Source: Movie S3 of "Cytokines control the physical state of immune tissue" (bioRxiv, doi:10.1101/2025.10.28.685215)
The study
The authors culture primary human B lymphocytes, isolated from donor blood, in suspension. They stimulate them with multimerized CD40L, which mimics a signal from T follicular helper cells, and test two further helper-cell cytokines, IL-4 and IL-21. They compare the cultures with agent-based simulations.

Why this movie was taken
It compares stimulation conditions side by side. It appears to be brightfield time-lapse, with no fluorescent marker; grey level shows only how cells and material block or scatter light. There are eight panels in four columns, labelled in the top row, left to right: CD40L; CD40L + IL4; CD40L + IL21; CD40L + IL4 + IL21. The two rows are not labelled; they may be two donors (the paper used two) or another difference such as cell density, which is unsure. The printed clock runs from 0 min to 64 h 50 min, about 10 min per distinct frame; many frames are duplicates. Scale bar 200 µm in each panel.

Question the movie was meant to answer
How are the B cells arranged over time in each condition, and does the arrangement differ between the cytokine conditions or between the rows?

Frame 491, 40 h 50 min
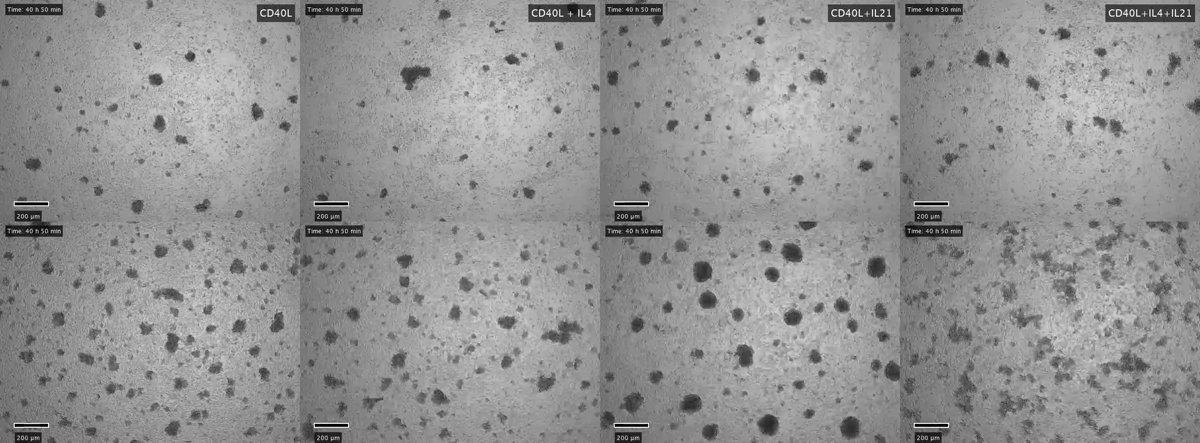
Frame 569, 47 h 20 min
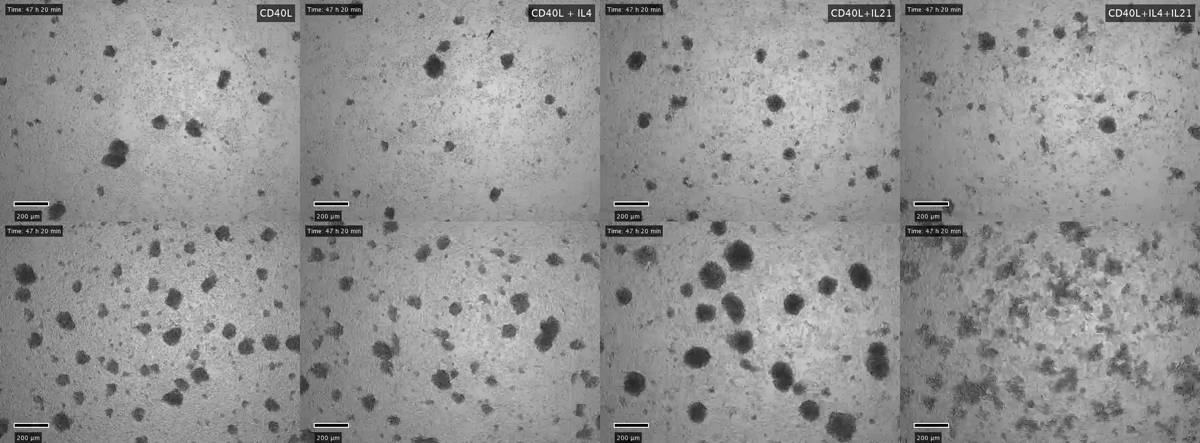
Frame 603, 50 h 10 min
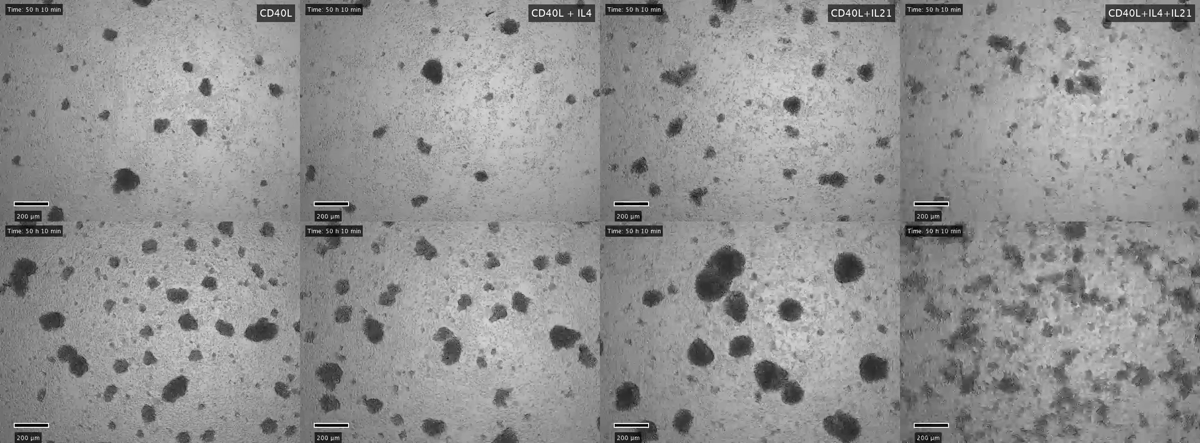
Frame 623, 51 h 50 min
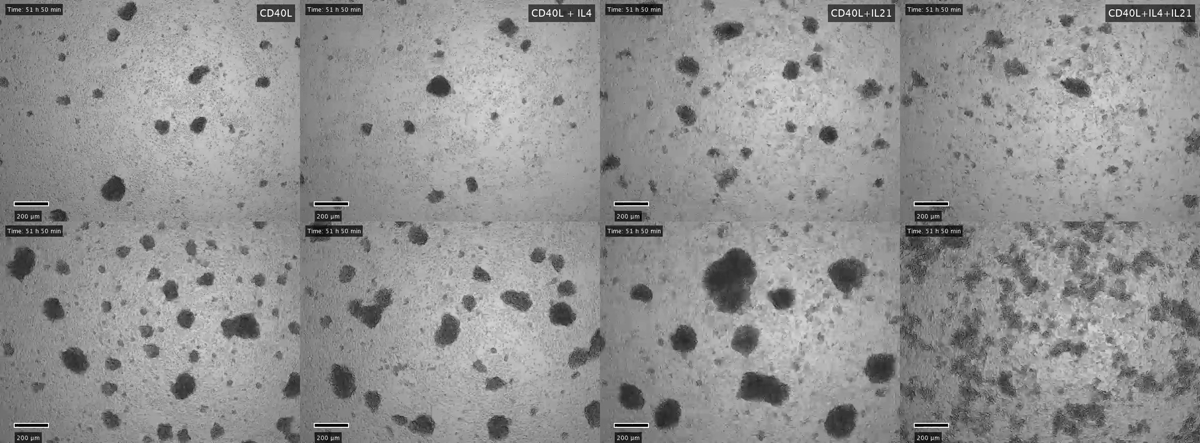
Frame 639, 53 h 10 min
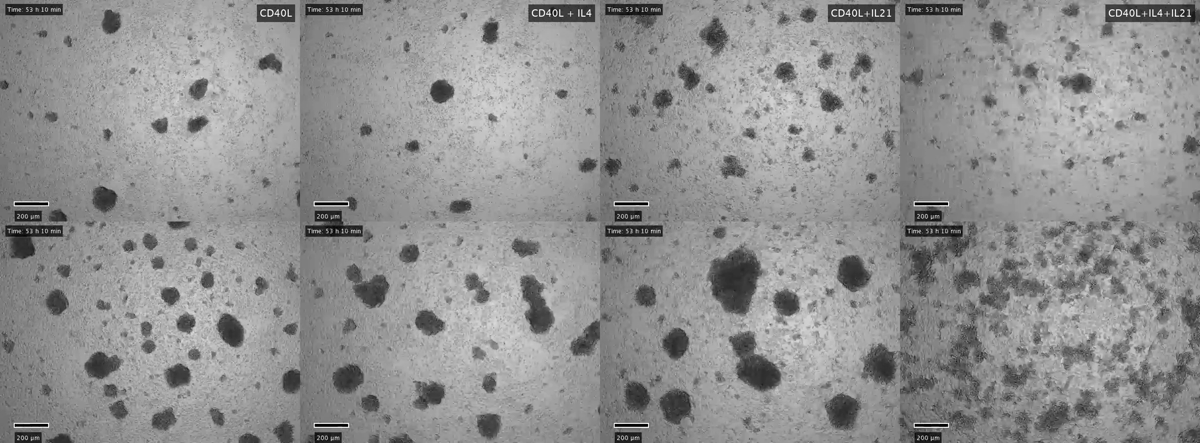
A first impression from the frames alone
Aggregates that had compacted later loosen, and several do so together. Seen: at 40 h 50 min this well has the darkest, roundest aggregates of the lower row. From about 55-57 h the largest body gains a pale, ragged rim and becomes an arch with gaps. Neighbours of different size also turn grainy-edged over the same hours. Lower CD40L and CD40L + IL4 keep smooth outlines. Large size could explain slow rounding, but it does not easily explain a compact body becoming ragged or smaller neighbours doing so too. Inference: IL-21 may bring a timed fall in cohesion or rise in motility, perhaps during plasmablast differentiation, or cell death at the rim. IL-21 is known to promote differentiation and, in some contexts, death; neither is measured here.

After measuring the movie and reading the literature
B-cell clumps with IL-21 compact, then loosen
In two wells of human B cells given CD40L plus IL-21, one strongly and one weakly, clumps that were at first rounder than with CD40L alone became ragged after about two days, while they also grew, so loosening and growth cannot yet be told apart.

Not settled first: no test here separates weaker cell-cell cohesion from growth or flattening. Ten of the 11 late tracked bodies in the lower CD40L + IL-21 well were growing fast, and the only slow one did not loosen.

What is seen is clear. B cells given CD40L gather into clumps that fuse and round up. In the lower CD40L + IL-21 well they are rounder at 41-45 h than with CD40L alone (area-weighted circularity 0.91 against 0.81) but fall to 0.41 by 61-65 h, while CD40L rises to 0.89; three segmentation thresholds agree. The change appears within size classes. The core pales along with the rim. Followed without a detected merger, 9 of 11 late bodies lose circularity, against 3 of 18 in CD40L and 0 of 13 in CD40L + IL-4. The upper row is weaker: 9 of 15, 2 of 8 and 0 of 2. Background texture is level and no frame jump occurs after 10 h. Onset is gradual, between about 41 and 54 h, before the first reader's 55-57 h.

Limits: the reversal is mainly shown for the population. Of tracks that began round, 4 of 26 lower and 3 of 6 upper bodies lost at least 0.1 within the track. Early extra roundness holds in 2 of 2 CD40L + IL-21 wells but 0 of 2 with IL-4 also present. No other movie holds the condition; Movie S1's CD40L wells are the same wells, and one huge body in Movie S2 becomes uneven late.

The Methods say cytokines were added along with CD40L. A delayed fall in cohesion or rise in motility is my best single reading, about 45%, because the core pales and fused bodies fail to round. Growth and accretion (30%) or flattening (15%) remain open, and may all act together. Summed absorbance rises, which speaks against wholesale death but does not count cells. Differentiation, adhesion, division and death are untested.

The source paper reports the outcome, IL-21 lowering circularity in two donors, and draws a round droplet becoming ragged under cytokines (Fig 4). What is left is the unplotted time course and the early extra roundness, which a single fixed effective temperature per cytokine would not predict. Nine literature searches found no closer match in open titles and abstracts. It is a modest extension of a published effect, from one strong well and one weak well.

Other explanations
1. Growth, crowding or accretion of small clumps outrunning rounding, 30%. For: lower IL21 bodies grow about 7%/h against 1-2% in lower CD40L; 9 of 10 fast-growing but 0 of 1 slow-growing bodies lose circularity, upper 6/7 against 3/8. Total aggregate area 0.087->0.316. Against: the core pales, and 3 of 8 slow upper bodies still fall. Area growth could itself be loosening, so this test is not decisive.
2. Flattening or spreading on the well floor, 15%. Would give wider, paler bodies; no z-stack.
3. Cell death, 5%. Against: summed absorbance rises 5.9->14.4, though it is not a calibrated cell count; not excluded.
4. Donor, density or single-well effect, contributing in any reading: rows are probably donors (inference) and differ in density.
5. Slow rounding of large bodies only: insufficient, small and mid-sized bodies change too. S2's huge body shows size or age may add.
6. Focus or video artefact, under 3%.

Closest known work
Nearest: the source preprint 10.1101/2025.10.28.685215 (opened): same wells, same end state, and a droplet-to-ragged scheme (Fig 4). Left as new: only the time course, early extra roundness in CD40L+IL21, paling of the core and coincidence with growth.
PMC5410582 (opened, passages): anti-CD40+IL-4 makes mouse B cells form large dense aggregates, LPS loose ones; stimulus sets tightness; no IL-21, no reversal.
PMC12304294 (opened, passages): human B-cell clustering differs with CD40L feeder level; no late loosening in passages read.
PMC8151070 (opened; searched words gave no match) and PMC9278277 (opened; no aggregate shape in the passage): differentiation background only.
PMC8089397 and PMC6143661 (search openings only, not opened): IL-21-induced apoptosis in mouse B cells; LFA-1/ICAM-1 aggregation of CD8 T cells.
Nine searches of open titles and abstracts gave no closer match.

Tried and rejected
Rejected: focus or frame splicing; threshold artefact; large size alone; rim-only change; S1 as independent control (same wells); sharp or synchronous onset (interval 41-54 h).
Came out against my reading: growth split, 0 of 1 slow-growing lower IL21 bodies loosens; only 4 of 26 initially round tracks lose >=0.1 in-track; upper IL21 well weak (9 of 15), its tracks centred at 53-65 h only 55% falling (n=11); upper broken-stick fits unresolved; 3 of 18 lower and 2 of 8 upper CD40L bodies also lose circularity.
Early phase, 150-400 px, 41-45 h, circularity/transmittance: lower IL21 0.92/0.39 against CD40L 0.81/0.48; upper IL21 0.89/0.41 against 0.79/0.45 (n=56 and 21 object-frames). But upper CD40L+IL4 is darker still (0.36), and CD40L+IL4+IL21 is not rounder: 0.79 upper, 0.47 lower. So early compaction is 2 of 2 CD40L+IL21 wells but 0 of 2 triple wells.

